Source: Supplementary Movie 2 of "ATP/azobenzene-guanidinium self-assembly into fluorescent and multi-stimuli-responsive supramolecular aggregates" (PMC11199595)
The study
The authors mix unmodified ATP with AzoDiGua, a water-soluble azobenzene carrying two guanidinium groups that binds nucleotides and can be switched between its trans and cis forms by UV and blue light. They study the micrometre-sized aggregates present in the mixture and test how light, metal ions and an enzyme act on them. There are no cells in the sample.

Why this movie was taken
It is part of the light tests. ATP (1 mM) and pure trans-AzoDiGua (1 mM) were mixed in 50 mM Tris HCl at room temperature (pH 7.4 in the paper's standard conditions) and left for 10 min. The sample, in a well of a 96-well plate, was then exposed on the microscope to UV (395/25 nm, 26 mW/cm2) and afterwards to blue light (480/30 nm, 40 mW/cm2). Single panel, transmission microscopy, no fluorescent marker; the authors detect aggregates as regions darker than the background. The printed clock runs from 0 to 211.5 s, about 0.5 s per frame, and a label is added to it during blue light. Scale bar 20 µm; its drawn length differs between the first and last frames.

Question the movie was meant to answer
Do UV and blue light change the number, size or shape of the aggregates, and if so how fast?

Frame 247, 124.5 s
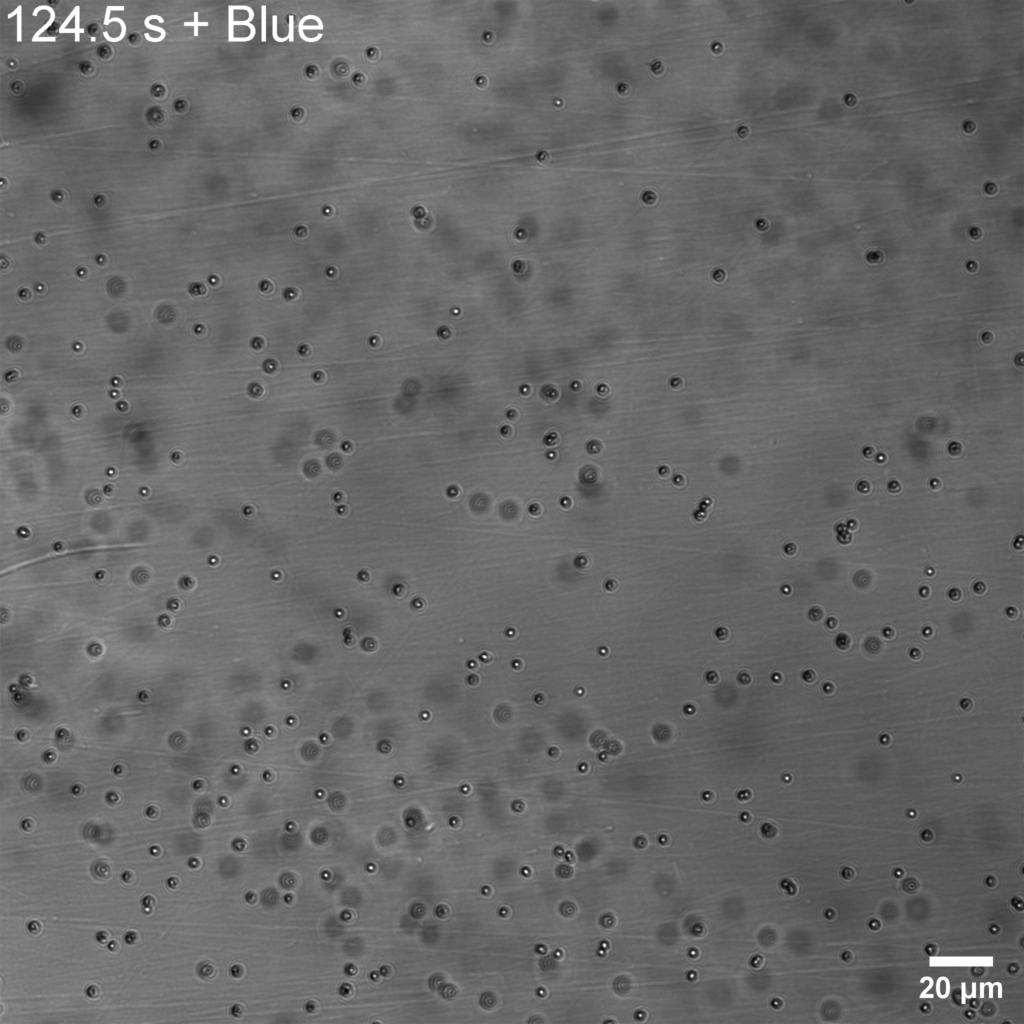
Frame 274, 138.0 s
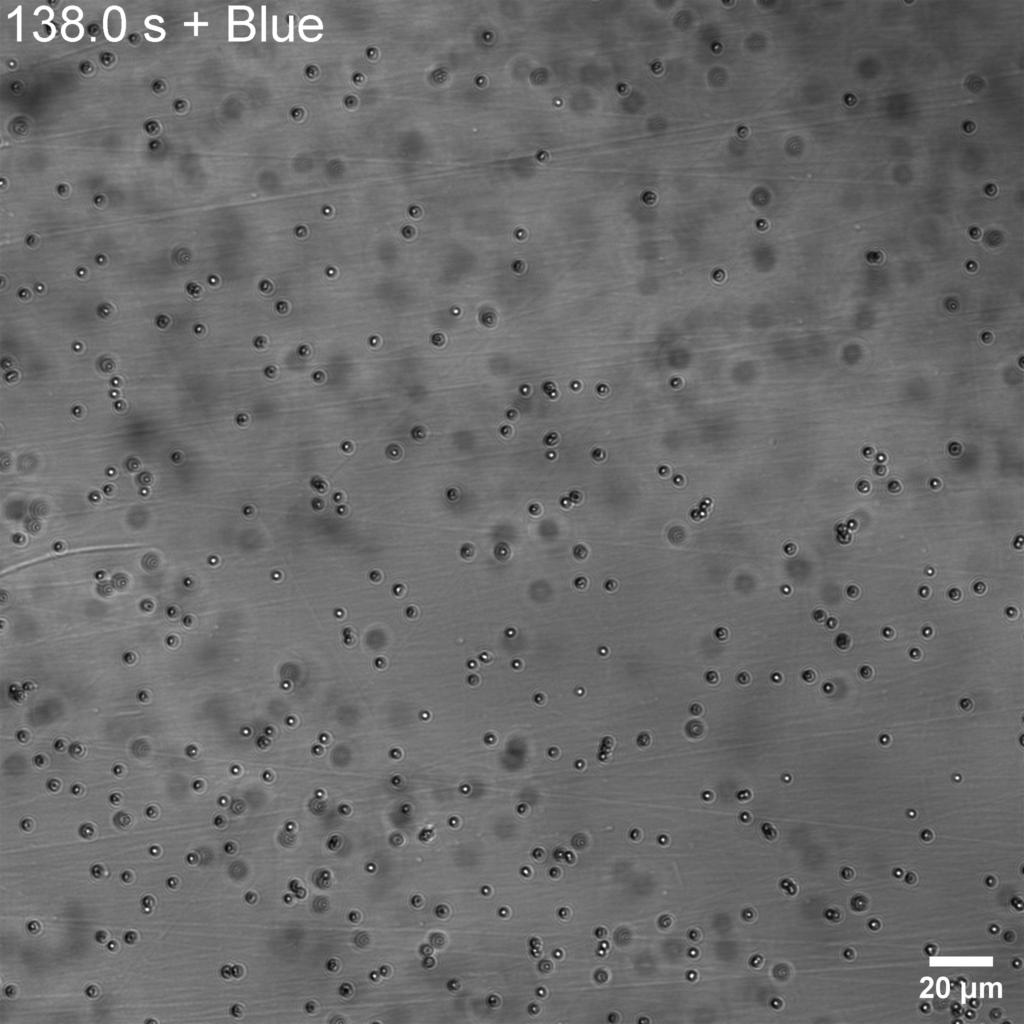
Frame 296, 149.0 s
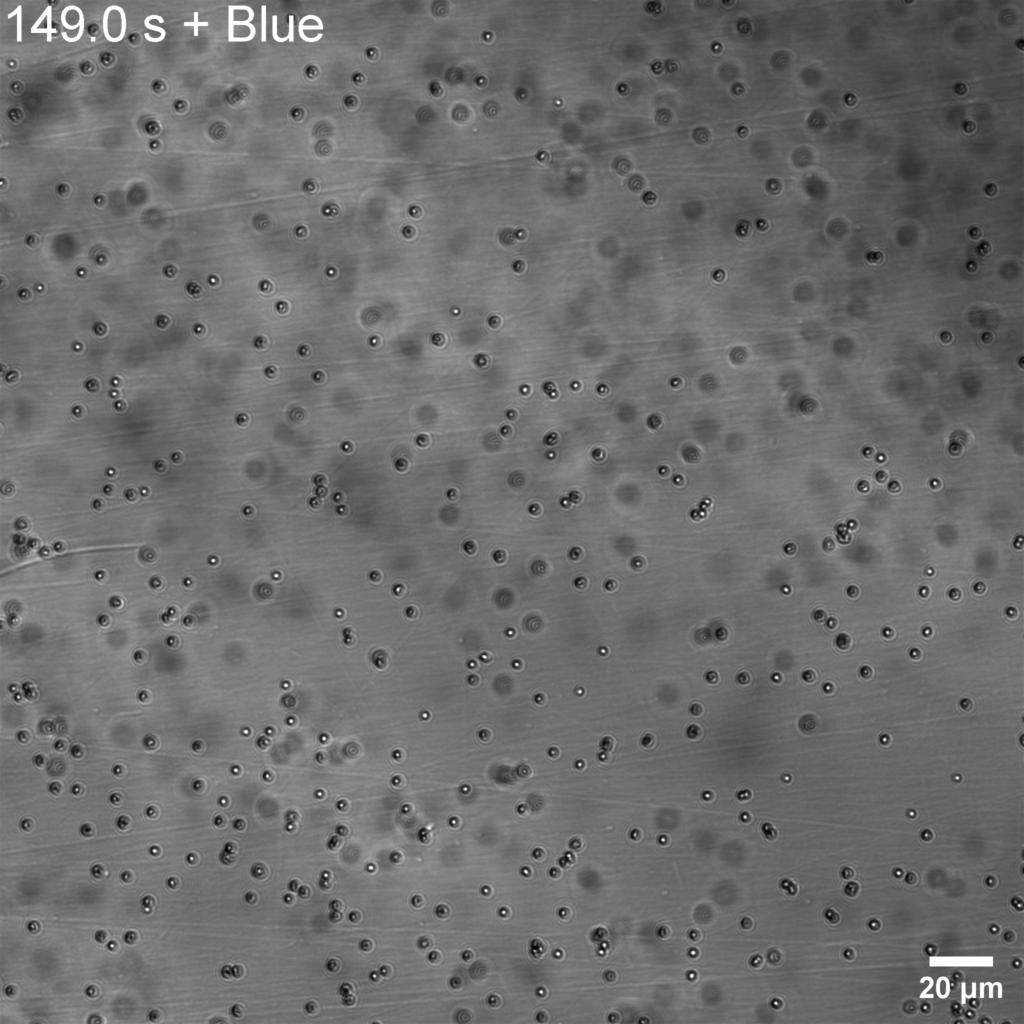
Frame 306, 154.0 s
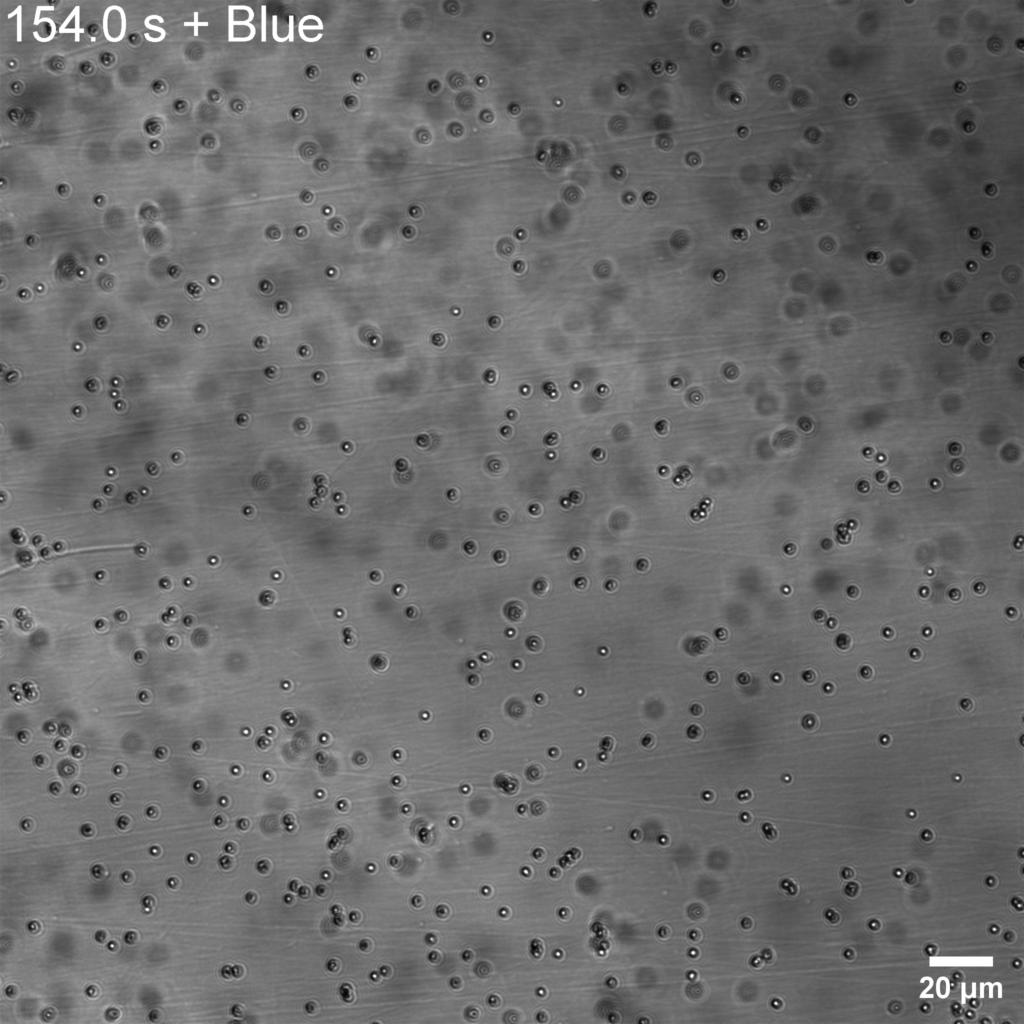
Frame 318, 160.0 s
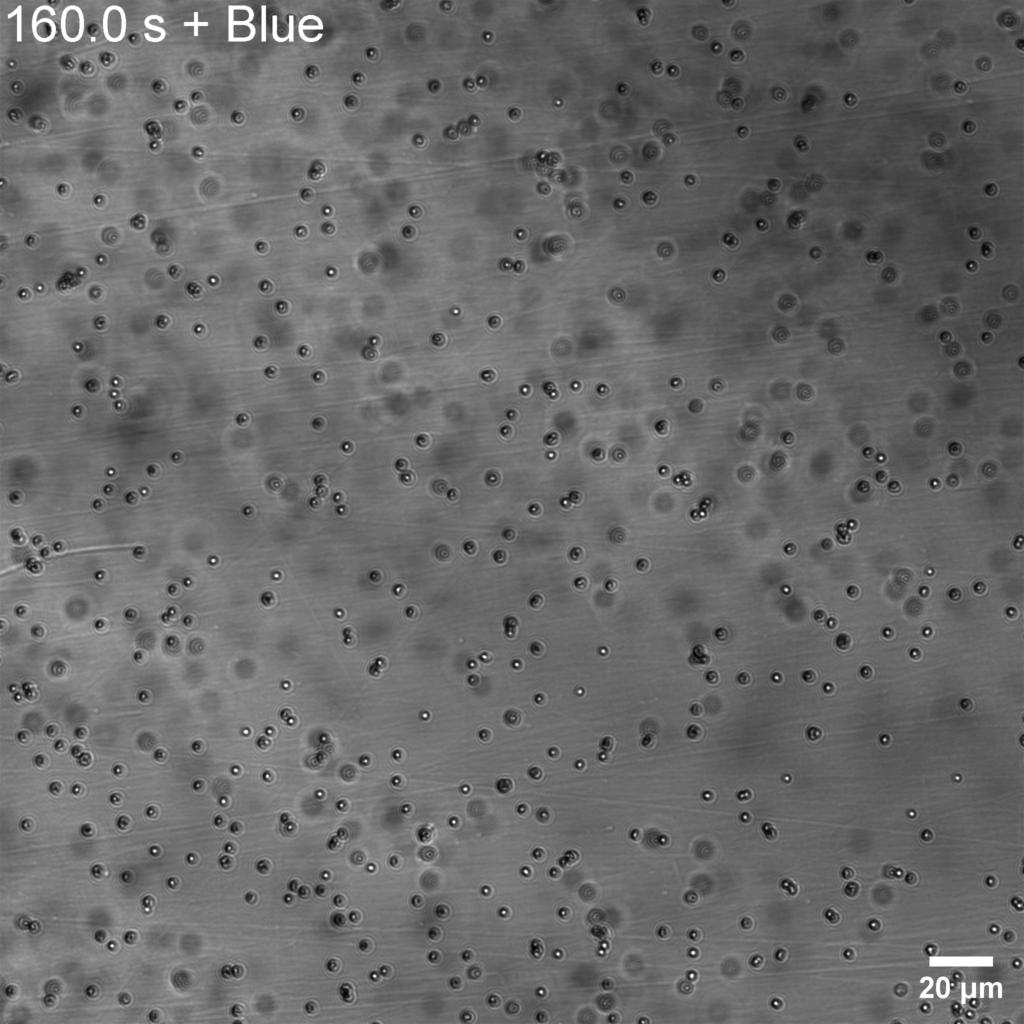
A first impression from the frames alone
Some re-formed bodies arrive as tight dumbbells or capsules, which could be arrested coalescence. My notes say no fusion is visible. However, the twin body looks more tightly joined than ordinary touching pairs, and it keeps that shape for about 90 s. The upright pair reads as two dots on arrival and later as one elongated outline. Inference: young bodies may be soft enough to begin merging in suspension and then stiffen, which would freeze them as short rods like those in the starting population. Vertical overlap or a focus effect could give the same picture at this resolution.

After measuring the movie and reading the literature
Some re-formed droplets settle as tight, lasting twins
After blue light, some ATP/azobenzene bodies settle as pairs whose centres look closer together than those of ordinary touching pairs and show no sign of merging further, which could mean that they began to merge and stopped, but one body lying obliquely on another is not ruled out.

Whether these bodies really fuse cannot be settled here: that needs depth stacks, and the movie has one focal plane. What can be checked is how close their centres look, and whether that changes.

When blue light brings the ATP/azobenzene bodies back, they sink onto the well bottom, mostly as single round bodies. The first reader picked out two that looked like fused twins. Both are real. Each comes down already double, turns over and lies still: the twin from about 119.5 s, the upright pair from about 165 s, to the end.

The claim that the upright pair changes from two dots into a smooth capsule fails. It keeps two centres and a length of 11.5-11.8 px in all seven frames tested. Only its brightness rises, as it does in ordinary singles.

In projection some pairs are tighter than others. Singles measure 6.5 px between dark edges (n=66). Seven tight doublets end at 10.8-11.8 px and four looser pairs at 14.5-15 px. I chose these by eye, but a rougher count of all two-spot pairs agrees: 31 of 58 that settle together lie at 3-7 px, against 7 of 121 that settle separately. Tight spacing was measured directly over 94 s in one doublet and 45 s in the pair; the twin's own trace is reliable only from about frame 360.

Of six approaches watched in strips, two end tight: at 744,795 and 569,186 separate bodies close up within about 2 s and then stop. The other four end at 8 px or more.

Coalescence that starts quickly and stops is my leading reading, at 43%. Oblique stacking of intact spheres is close behind, at 37%. Against fusion, both newcomers arrive at a different height; 986,249 reaches nearly the touching length while tumbling; 551,391 seems to widen later. Against stacking, 889,303 has two about equally bright centres, tight spacings cover a narrow range, and three of four tumbling doublets stay mostly short. Softness of young bodies and later stiffening are untested.

The paper describes aggregation of individual bodies and pools all shapes in its circularity plots; the parts I read report no merging or classes of doublet. Its other movie is too crowded for the test. Stopped coalescence is known in particle-coated droplets, and a related azobenzene-DNA system can be soft solid or liquid. This would be one more case of a known kind, if it is fusion at all.

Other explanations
(a) Oblique stacking of two intact spheres, about 37%. For: 5.5 px against 8 px needs a tilt of only about 45 degrees; in both filmed tight joinings the newcomer arrives out of focus, so at another height; 986,249 shows nearly the touching length while tumbling; 551,391 may widen later. Against: about equal brightness of the two centres in 889,303 (weak, because brightness also rises with time after landing: 12 to 62 for the late body of 147,905); narrow range of tight spacings; no outward sliding in the pair (45 s) or 744,795 (94 s).
(b) Bodies born as twins, about 12%. For: most tight doublets are already double when first in focus. Against: 744,795 and 569,186 form from two separate bodies.
(c) Focus or interference pattern in one larger body, about 8%. Plausible for round two-spot bodies (264,742 and 694,861, median aspect about 1.1 while turning), which are not among my seven.
(d) Ongoing slow fusion after landing: rejected for the pair and 744,795, whose lengths do not shrink.

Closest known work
Nearest opened: PMC11736840 (passages): oil droplets stopped part-way through merging by jammed surface particles. Same: lasting non-spherical shape. Differs: particle-coated emulsion with a tested mechanism. PMC10169843 (passages): azobenzene cation azoTAB with short DNA gives soft solids or liquid droplets depending on salt and trans fraction, switched by light. Same: photoswitch-controlled, possibly part-liquid bodies. Differs: DNA, not ATP; no arrested doublets in the passages read. PMC11199595 (opened): same movie, aggregation only. Abstracts only: PMC11788481 (simulated arrest of condensate fusion), PMC12636018 (partial coalescence of particle-filled drops), PMC8514506 (fusion of viscoelastic condensates). Left as new: only a possible case of stopped merging in ATP/AzoDiGua, unproven.

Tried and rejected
Thresholded outline aspect ratio: unstable, because bright centres open the dark outline. Two-template fits: usable for 569, 147, 789 and settled 744; they diverged for the pair, 889 and tumbling 744 and are not used there. One profile run printed nothing and was rerun; in it the twin fails before frame 385 and 986,249 fails at frame 345. Spot tracking before landing locks on wrong features. The shrinkage of 264,742 (5.45 to 4.65 px) is in a nearly round body with one faint spot; not taken as fusion. Spacing in 986,249 jumps from 6.8 to 5.3 px at about frame 380-390 with one spot near zero strength, so it is not a reliable time trace. Young against old fusion could not be tested: too few contacts. One event only: a tight doublet near 819,114 is bumped by later bodies at frames 338-358, which move on.

